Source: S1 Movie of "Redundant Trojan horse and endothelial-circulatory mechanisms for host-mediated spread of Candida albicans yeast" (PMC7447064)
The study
The authors inject the fungus Candida albicans into the yolk sac of transparent zebrafish larvae about 32 h after fertilization, and image fungi and host cells in the living animal to test which host processes affect where the yeast go.

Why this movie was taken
It follows individual immune cells near the infection over time. The larva is Tg(mpeg1:GAL4/UAS:nfsb-mCherry)/Tg(mpx:EGFP): macrophages are red and neutrophils green. The fungus is a yeast-locked C. albicans strain, shown in blue in the matching figure; it may look cyan or white where the signal is bright or channels overlap. The strain is probably NRG1OEX-iRFP (far-red), but the caption does not name it. The larva was chosen because phagocytes were already at the infection site when scored at 24 h post infection (hpi). Single panel, confocal time-lapse of about 7 h from about 32 hpi, 486 frames; the frame interval is not stated. No clock or scale bar is visible in the frames checked.

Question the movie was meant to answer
How do macrophages, neutrophils and yeast behave, and where do they move, in and around the infection site over several hours?

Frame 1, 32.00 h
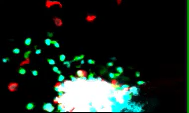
The larva's innate immune system is confronting a *Candida albicans* colony in the yolk sac. If the strain is NRG1OEX, its overexpressed repressor blocks hyphal growth, so the fungus multiplies as yeast without penetrating tissue as filaments. In other infections, damage signals and chemokines draw in neutrophils and macrophages, which engulf fungi; phagocytes may kill yeast, contain them or carry them away. The movie follows phagocyte and yeast movements to see which of these fates is plausible here.

At 32 h recruitment is already well advanced. Yeast and phagocytes appear packed into one dense focus, where the channels saturate together and individual cells cannot be resolved; along one flank, yeast signal continues with little macrophage signal. Around it, some twenty mpx:EGFP neutrophils form a loose halo. Many are rounded and overlap the yeast channel, some with an EGFP rim, so they have probably engulfed yeast, although spectral bleed-through or cells stacked in depth could look the same. Others lack that signal, and a few are elongated, as crawling neutrophils are.

mpeg1 macrophages are fewer: some border the focus, while others lie farther out, rounded or stretched. Two have paler centres, possibly ingested material. One frame cannot show whether any cell is arriving or leaving.

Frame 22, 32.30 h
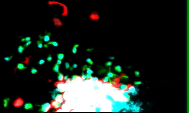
Over these 18 minutes the phagocytes patrol and probe each other without visibly dispersing the colony. Macrophages are the more obvious remodelers. The most distant elongated one extends its front along a curved path and then withdraws its rear, as in front-led crawling; its front now bends toward the focus. Another reaches a neighbouring neutrophil, drapes a process over it, then remains stretched beside it. The neutrophil stays intact, so this looks like contact rather than engulfment. A rounded macrophage skirts the focus, with a neutrophil travelling beside it for part of the way.

Neutrophils mostly shuffle and change shape locally, with no clear net flow in or out. Their yeast-channel signal moves with them, which weakens the chance-stacking explanation but still leaves bleed-through possible.

At the focus, macrophage signal spreads along parts of the border and surrounds bright bodies on one side, perhaps wrapping yeast-laden material. The yeast-rich flank barely changes, and no clear carriage of yeast away is visible.

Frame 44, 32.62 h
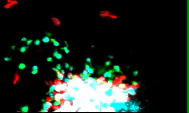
Macrophages keep patrolling around the focus, and one now crosses the whole field far faster than any of these cells crawls. This mpeg1 cell enters far out at 32.39 h, covers more than half the field within about a minute, pauses beside a halo neutrophil, then passes the outer neutrophils and is gone after 32.51 h. Blood flow probably carries it through a vessel over the yolk, though no vessel is labelled here.

Contacts between crawling macrophages and neutrophils prove temporary. The macrophage draped over a neutrophil shifts its body to the far side, draws out into a tail and lets go, leaving the neutrophil round and intact, so this was inspection rather than engulfment. The distant elongated macrophage withdraws the front that had bent toward the focus and crawls steadily the other way, so that bend was not commitment to the colony. Another outer macrophage stretches parallel to the border.

One neutrophil crawls sideways into the neighbouring cluster with its yeast-channel signal, yet most of the halo holds its place.

At the focus, macrophage signal now outlines more bright bodies, and yeast-only patches open within the saturated mass. Packed phagocytes are probably rearranging, though a focus shift could contribute. The yeast-rich flank persists, with no clear export of yeast.

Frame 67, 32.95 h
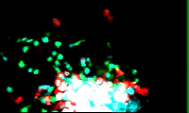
Some phagocytes are now reaching out of the packed focus, giving the first candidate for outward movement of yeast. On the flank facing most of the halo, a thin mpeg1 process comes to carry yeast-channel signal and then lengthens into an arc, with macrophage signal at its outer end. A phagocyte is probably pulling ingested yeast outward, though the arc is still close to the colony and could involve overlapping cells. Nearby rounded macrophages form rims around bright contents, which supports uptake.

A second way for yeast to travel shows far from the colony. A rounded EGFP- and yeast-positive cell sits there from 32.66 h, slides along for a few minutes, then at 32.76 h appears as several copies strung along one line and is gone by the next frame. A single cell swept along while the depth stack was being scanned would look like this. It follows much the same route as the fast macrophage seen earlier, so blood flow probably carries it, yeast included.

At the opposite corner of the colony, a macrophage pushes beyond the border beside the yeast-rich flank, which persists. The distant crawling macrophage leaves the field, and the one that released the neutrophil branches and moves on.

Most neutrophils stay local, but one rounds up, then stretches and crawls away from the cluster, its yeast-channel body trailing behind an EGFP-rich front. A touching pair separates.

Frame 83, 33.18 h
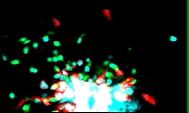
The phagocyte arc proposed as an outward yeast carrier pulls its inner end away from the colony and rounds up as a separate body with strong yeast-channel signal and flecks of mpeg1. This strengthens the case for a yeast-laden macrophage leaving the packed focus, although it has travelled barely beyond the border. On the opposite side, the macrophage beside the yeast-rich flank also detaches, elongates and crawls outward, without visible yeast signal, so departure does not require a load.

Traffic also runs inward: the macrophage beside the outlying neutrophil branches, then stretches toward the colony until its signal joins that of border macrophages, perhaps as contact rather than fusion.

A thin neutrophil crawls away from the halo and fades, probably leaving the imaged depth. Farther out, an EGFP- and yeast-positive cell appears suddenly at about 33.10 h on the route the two fast cells took, then barely moves. It probably arrived by blood and lodged there, though its origin is unseen. Most neutrophils stay local.

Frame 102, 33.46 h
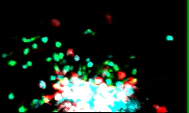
A macrophage now leaves the packed border and threads outward through the halo, a second route by which yeast could be carried away. It squeezes between neutrophils, presses against a tight cluster of them, stretches into a long process, then rounds up beyond the cluster within minutes. Its paler interior may be ingested yeast, but overlap cannot be excluded. It stops beside a yeast-positive round body that has itself drifted slightly outward. By contrast, the body that pinched off from the arc stays put, so detachment has not yet become sustained transport.

The macrophage bridge to the colony breaks into inner and outer parts, favouring contact between cells over fusion. The yeast-free macrophage on the opposite side keeps crawling away.

One neutrophil crawls outward with its yeast-channel signal; another apparent single body resolves into two, probably overlapping cells separating. Most neutrophils and the yeast-rich flank hold their place, while patches within the focus keep rearranging.

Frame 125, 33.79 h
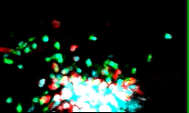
A macrophage at the colony border now appears to take up a neutrophil, or EGFP-bearing debris from one, which would be clearance of host cells as well as yeast. Its mpeg1 signal first lies against the base of an EGFP-positive body, then rims it within about 12 minutes; the pair separates from the border and shifts outward together. That favours engulfment over the passing contact seen earlier, though close stacking remains possible.

The macrophage that threaded out through the halo stretches, briefly touches the yeast-positive round body and moves on alone. Its pale flecks travel with it, strengthening the case for an ingested load. The body pinched off from the arc remains nearly parked.

A new macrophage reaches in from outside among the outer neutrophils, then partly withdraws, while the yeast-free one on the opposite side leaves the field. Another macrophage shows beside the halo for only two frames, at 33.66 h, probably a further fast transit. One overlapping neutrophil pair separates, only the EGFP-brighter cell crawling off.

Yeast-only patches widen within the focus. By about 33.7 h a thin yeast-signal streak appears beyond the persistent yeast-rich flank, with mpeg1 signal along it about as strong as the yeast signal, so a thin macrophage is probably carrying it.

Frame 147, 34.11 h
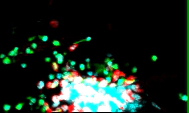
Yeast signal now moves away from the colony in a sustained way. The thin streak beyond the yeast-rich flank separates and advances outward along its long axis throughout these 19 minutes. Around 33.9 h a faint mpeg1 process reaches ahead of its outer end, and mpeg1 along the streak fades as it goes, so an elongated, dim macrophage is probably drawing yeast out behind its front. Yeast-locked fungus cannot crawl, and drift in fluid would not supply such a process. This is a stronger export candidate than the body pinched off from the arc, which remains parked.

The pale yeast-positive body beside the threading macrophage also travels, moving sideways to a neutrophil pair by about 33.95 h and then overlapping one of them. It is probably an infected cell making contact; transfer of yeast cannot be judged.

The mpeg1-rimmed EGFP body stays together, further supporting engulfment. The macrophage reaching in from outside overlaps a neutrophil, then withdraws.

One yeast-positive neutrophil rapidly throws a long EGFP process toward the threading macrophage. The far-out parked cell is still in place at 34.01 h and gone one frame later, as if released into flow; a different EGFP- and yeast-positive cell then enters at the field's edge.

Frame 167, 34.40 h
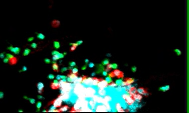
Yeast-positive cells now travel both toward and away from the colony, so carriage need not mean net dissemination. The thin yeast-signal streak keeps advancing outward and leaves the field by 34.40 h, completing the clearest apparent export, with only faint mpeg1 left to mark its probable macrophage carrier. Meanwhile the EGFP- and yeast-positive cell that entered at the edge crawls toward the colony, its EGFP-rich front leading. An outlying neutrophil without yeast signal stays put until about 34.25 h, then crawls outward.

A macrophage without visible yeast signal is delivered to the halo within about a minute. At 34.34 h one frame catches it at several points along the route taken by the earlier fast cells, and the next finds it rounding up among the outer neutrophils. Blood flow probably brought it, so the halo receives new cells from the circulation as well as by crawling.

The parked body from the arc still does not travel, but its mpeg1 signal shifts from one side to the other, suggesting a live macrophage moving around its load. A neighbouring macrophage reaches toward it, then retracts to the border.

The neutrophil withdraws its long process; the threading macrophage then stretches over and touches it. The mpeg1-rimmed EGFP body persists.

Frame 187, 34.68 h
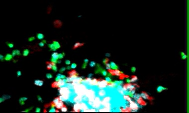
Phagocytes keep exchanging contacts, and the apparent engulfment of a neutrophil now looks doubtful. The mpeg1-rimmed EGFP body stays paired until about 34.54 h; then the macrophage extends a process away and draws aside with a pale load, leaving a compact EGFP-positive body beside it. Close wrapping or stacking now explains that pair better than engulfment, although release of a swallowed cell is possible.

Likewise, the yeast-positive neutrophil beside the threading macrophage stretches away and joins a neighbouring neutrophil by 34.54 h, while the macrophage moves on with its pale flecks. The yeast-free macrophage that blood flow probably delivered touches a neutrophil and has almost left the field by 34.50 h, so its stop at the halo lasted under ten minutes.

The body from the arc barely travels, but its mpeg1 signal shifts around it and its yeast content elongates into lobes, probably several yeast rearranging within a live macrophage. A neutrophil nearby extends a long process outward, then pulls its body after it. Macrophages also spread over the outer yeast-rich flank, where yeast-only signal recedes, suggesting coverage or uptake.

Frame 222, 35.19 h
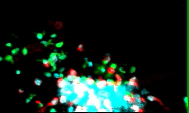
Several phagocytes now carry yeast outward, giving stronger candidates for cell-borne export. Beside the tight neutrophil cluster, a small body with mpeg1 and pale contents splits from a macrophage after 34.68 h and travels away from the colony past the parked body. It dims on the way, probably changing depth. Two overlapping cells parting is likelier than one cell dividing, since the macrophage left behind rounds up with little visible yeast signal.

By the outer yeast-rich flank, another macrophage repeatedly extends and shortens a process, then separates from the border with a bright yeast-positive body behind a long mpeg1 process pointing outward, probably its leading front.

The EGFP- and yeast-positive cell that had crawled toward the colony reverses and reaches the edge of the field, so its approach was temporary. The parked body still only reshapes. A broad yeast-only area persists, so macrophage coverage of that flank has not progressed to visible clearance.

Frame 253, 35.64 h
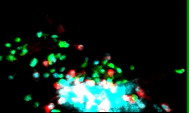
Yeast-laden phagocytes now complete some of the departures begun earlier, strengthening the case for cell-borne export. By the outer yeast-rich flank, the macrophage with the long process crawls outward, its yeast-positive body following the process until the cell shortens, confirming that the process was its front. A yeast-signal streak without clear mpeg1 follows much the same path, perhaps inside a dim or unlabelled phagocyte. The small mpeg1 body that split off near the tight cluster keeps travelling and leaves the field after 35.49 h.

The long-parked body from the arc also moves at last: it bends into lobes by 35.56 h, then shifts about one body length, though alongside the halo rather than clearly outward.

At the neutrophil cluster, an EGFP- and yeast-positive cell parts from a macrophage by 35.41 h and moves outward. Its yeast signal leaves with it while the macrophage rounds up, so no transfer is evident.

An elongated EGFP cell enters at the far edge after 35.41 h and crawls inward, possibly the earlier visitor returning. In the colony, strong mpeg1 overlap has fallen from about three quarters of the yeast area at the start to about two fifths, while the yeast area itself is little changed. Macrophages have left, died or lost signal there, but the yeast are not visibly depleted.

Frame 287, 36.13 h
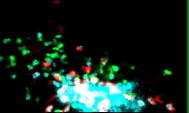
Macrophage-borne departure by the outer yeast-rich flank slows into a meeting between carriers. A second macrophage with pale contents, probably yeast, leaves the border after 35.64 h and crawls outward. From 35.97 h its long process repeatedly reaches for the macrophage that left earlier, touching it at about 36.03–36.08 h and drawing back to a short branched front by 36.13 h. Each cell keeps its own pale contents, so this looks like contact, with no sign of yeast transfer. The lead carrier barely advances, and the yeast-signal streak near it is lost from view.

Not all movement is outward: another macrophage glides sideways through the neutrophil halo, mostly after 35.80 h, and stops beside a yeast-positive body. A border macrophage creeps along the colony edge and stretches into the halo. Neutrophils stay motile too: an overlapping pair separates, one crawling off while the brighter stays. The far-edge EGFP cell moves inward early, then hesitates.

The body from the arc reshapes and swings about one body length back and forth, so its earlier shift was not the start of sustained travel. Yeast still fill the colony, while macrophage signal inside it keeps thinning.

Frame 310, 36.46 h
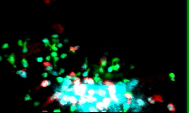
Another yeast-laden macrophage moves off the colony border, and the long-parked body from the arc finally travels. The border macrophage moves outward into the outer halo with brightening pale contents and a yeast-positive body close behind. From about 36.26 h a thin mpeg1 process points outward from the pair. It could be the macrophage's own leading front or belong to the trailing body, which may lie inside the macrophage or be a second cell.

The parked body's mpeg1 signal swings around its yeast load to the outward side by 36.30 h, and the cell crawls about two body lengths farther from the colony. A small neutrophil converges on it, and the two stay touching from 36.34 h. Its immobility was therefore a long pause between moves.

By the outer yeast-rich flank, the following macrophage reaches the lead carrier around 36.19–36.24 h, retracts, reaches it again, then rounds up. Its yeast stays behind its front, so this is repeated probing without visible transfer. The far-edge neutrophil stretches and rounds without advancing inward. Yeast still fill the colony around fewer, more separate patches of macrophage signal.

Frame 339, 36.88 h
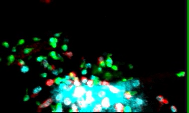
Two yeast-bearing macrophages now leave the flank near the neutrophil halo, strengthening the case for cell-borne export. The border macrophage and its trailing yeast-positive body prove to be separate: the body slides past by 36.60 h and moves outward behind the thin mpeg1 process, so that process is probably the front of a second, dimmer carrier. The brighter macrophage rounds up and shifts back beside a border neutrophil. Its pale contents largely disappear; they may have been overlap, but yeast transfer cannot be excluded. Farther along the same flank, an elongated macrophage with pale contents gradually separates from the colony.

The macrophage that had threaded out through the halo hours earlier turns back: it overlaps a neutrophil at about 36.46 h, then moves in beside the nearest neutrophils with its pale flecks, so an outward carrier can return.

Beyond the yeast-rich flank, the following carrier stretches to touch the lead carrier by 36.60 h, then retracts, its yeast still behind its front. It has nevertheless advanced outward, so contact probing accompanies net movement.

The body from the arc stops again and rounds up beside a small EGFP cell. The far-edge neutrophil crawls farther away, and a macrophage shows far out in a single frame at 36.79 h, probably swept by in blood. Only about a third of the colony's yeast area still has strong mpeg1 overlap, but that area has not shrunk.

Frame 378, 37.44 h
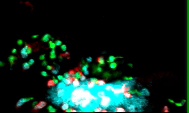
Yeast-bearing cells spread farther through the outer halo, but neutrophils repeatedly meet them, so export runs alongside continued phagocyte surveillance. The body from the arc sets off again. An mpeg1-rich front lies ahead of it by 36.96 h, its yeast signal moves toward that front over the next few minutes, and a small EGFP- and yeast-positive cell is left where it had lain. The body then travels two to three body lengths farther from the colony and ends against a neutrophil. Front-led crawling by a loaded macrophage explains this best, although a handover of yeast between two overlapping cells cannot be excluded.

A paler body slips past a neutrophil and travels outward too; an EGFP- and yeast-positive cell then crawls over to touch it. The dim carrier with the thin mpeg1 process also advances, and a stretched neutrophil overlaps it by 37.44 h; which cell now holds the yeast is unclear.

Beyond the yeast-rich flank, the lead carrier leaves the field after 36.96 h; its follower pauses, rounds up, then heads for the same edge. On the flank itself, a yeast-positive body without clear mpeg1 or EGFP shifts steadily outward along the margin. An elongated neutrophil enters from the far side, and another stretches among the persistent yeast.

At the halo-facing border, macrophages bulge and reach outward after 37.17 h, probably mobilising. Inside the colony, strong mpeg1 overlap keeps falling without visible clearance of yeast.

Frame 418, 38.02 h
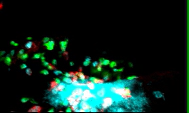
Another yeast load leaves the outer yeast-rich flank, apparently carried rather than drifting. The yeast-positive body that had been edging along the margin, without clear mpeg1 or EGFP, separates gradually, mostly after 37.63 h, and moves outward with a thin process from 37.83 h; a dim or unlabelled phagocyte is the likeliest carrier. The earlier follower macrophage has left the field, and the elongated neutrophil rounds up and leaves too.

Beyond the opposite flank, the neutrophil overlapping the dim carrier separates by 37.54 h and stays behind while the yeast moves out of view, so uptake by that neutrophil is unlikely.

In the halo, the paler yeast body shows mpeg1 flecks, so it is probably a macrophage. It moves outward until about 37.7 h, then turns back; a neutrophil departs, returns to touch it, then parts again. The body from the arc stops once more at the outer neutrophils as its neighbour leaves; a faint, fixed band of signal runs beside it, so the dim mpeg1 there need not be its own. Other neutrophils briefly cluster, then split into two groups.

Within the colony, mpeg1 signal resolves into rounded bodies, probably phagocytes rearranging. Strong overlap now covers under a third of the yeast area, without visible yeast depletion.

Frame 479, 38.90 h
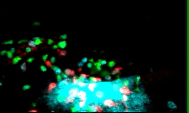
Yeast carriage continues at a slower pace, while new macrophages mobilise from the border. The yeast-positive body beyond the yeast-rich flank moves outward until about 38.47 h, then nearly stops and rounds up. This stop-and-go movement fits a dim or unlabelled phagocyte better than steady drift. Near the halo, a macrophage with pale contents emerges among the neutrophils after 38.31 h and stretches outward by 38.90 h; another rounds up just off the border.

Contacts remain brief. A neutrophil covers the paler yeast-bearing macrophage until about 38.47 h and is gone by 38.75 h, leaving the yeast behind. The body from the arc stays among the outer neutrophils, and by 38.70 h mpeg1 flecks mottle its yeast, which fits the loaded macrophage that left the colony earlier; a compact neutrophil overlaps it, then separates.

At the yeast-rich flank, a neutrophil stretches outward, draws back by 38.75 h, then extends among the yeast. Macrophages also reach into this flank. Strong mpeg1 overlap shrinks to about a fifth of the colony and more than half its area becomes yeast-only. Bright yeast area has not shrunk, and a faint yeast-positive margin spreads around it, so macrophage loss here is not clearance.

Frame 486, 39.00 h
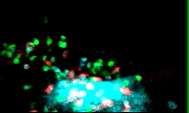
Even over these six minutes, yeast-bearing macrophages keep probing, but no load makes a clear new departure. A pale, yeast-positive cell apart from the outer neutrophils extends an mpeg1 process toward the colony by 38.96 h, then withdraws it and rounds up with its yeast. This is active behaviour by a loaded macrophage, not drifting fungus. Among the outer neutrophils, the body from the arc shifts beside a neutrophil, and mpeg1 flecks surround its yeast from 38.97 h, consistent with a macrophage still holding its load. A neighbouring neutrophil reaches over it by 39.00 h, without evident transfer.

At the colony's halo-side edge, a macrophage pushes out a small front at 38.97 h and its body follows slightly. The neutrophil at the yeast-rich flank pulls in its long extension and rounds up at the margin. The carrier candidate beyond that flank stays paused.

After seven hours yeast still fill the colony, but macrophages with strong mpeg1 signal occupy only scattered spots within it. Phagocytes can apparently carry yeast outward; containment, killing and fungal growth cannot be separated here.

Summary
The larva's macrophages and neutrophils surround a yeast colony in the yolk sac, and some phagocytes move yeast away from it. At 32.00 h a dense, saturated focus of yeast and phagocytes was ringed by neutrophils. A yeast-laden macrophage pinched off by 33.18 h, paused for hours, then crawled farther out around 36.3 h and again from about 37.0 to 37.5 h, stopping among the outer neutrophils. Another macrophage threaded out through the halo by 33.46 h but came back toward the neutrophils around 36.5 h. A thin yeast streak, probably in a dim macrophage, left the field by 34.40 h, and macrophages carried yeast off both flanks from about 35.2 to 37.4 h. A load without visible reporter left after 37.63 h and stopped near 38.5 h. Contacts with neutrophils were mostly brief, without demonstrable transfer of yeast.

A faster traffic ran past the colony. Macrophages (32.39–32.51, 34.34 h) and a yeast-positive neutrophil (32.66–32.76 h) swept along one curved route, crossing much of the field in about a minute, probably in blood.

The colony persisted but changed. Strong mpeg1 overlap fell from about three quarters of its area to one fifth, while the bright yeast area stayed within about 7% of its starting size. The movie cannot separate killing, containment and growth.

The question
The movie answers it partly. Macrophages patrol, probe, enter and leave the colony edge, and some carry yeast outward with pauses and reversals. Neutrophils mostly shuffle in the halo, though individuals crawl in both directions and repeatedly touch loaded cells. Most yeast remain in the colony; yeast seen apart from it usually move as if inside phagocytes. Crawling moves loads a few body lengths over minutes to hours; flow can move a cell across the field in about a minute.

Containment inside cells is inferred from overlap and shared movement. Saturation and unseen depth leave uptake uncertain, and no vessel is labelled, so transport by blood is inferred from speed and the shared route. The field is too small to show where departing yeast go or whether they establish infection elsewhere.

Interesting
1. Macrophage signal drains from the colony while the bright yeast area barely changes and a faint yeast-positive margin spreads. Macrophage departure or death, or fading of mCherry, could explain this; many macrophages outside stay bright, so uniform bleaching is not the whole answer. The margin could be growth, shed yeast or scattered light. The change is clear, its cause is not. Unsaturated stacks with a death marker and fungal counts would test it.

2. Yeast-channel signal in halo neutrophils falls to about half between 32.00 and 39.00 h, relative to the EGFP channel. In other larvae with the same reporters, neutrophils far from the yeast show almost none, so bleed-through is unlikely to be the main source, although imaging settings may differ. They may have digested or released yeast, been replaced, or held yeast whose fluorescence faded. I am fairly sure of the trend and unsure of the cause. Photoconverted, tracked neutrophils would separate these.

3. Some yeast travel without visible mpeg1 or EGFP (35.3–35.7, after 37.4 h). Gal4/UAS lines in zebrafish are often variegated or silenced [PMC9928119], which could hide macrophage carriers; another cell type or fluid flow is possible. Stop-and-go movement makes a cell likely, not certain. A membrane label in all cells, a second macrophage reporter or macrophage ablation would test this.

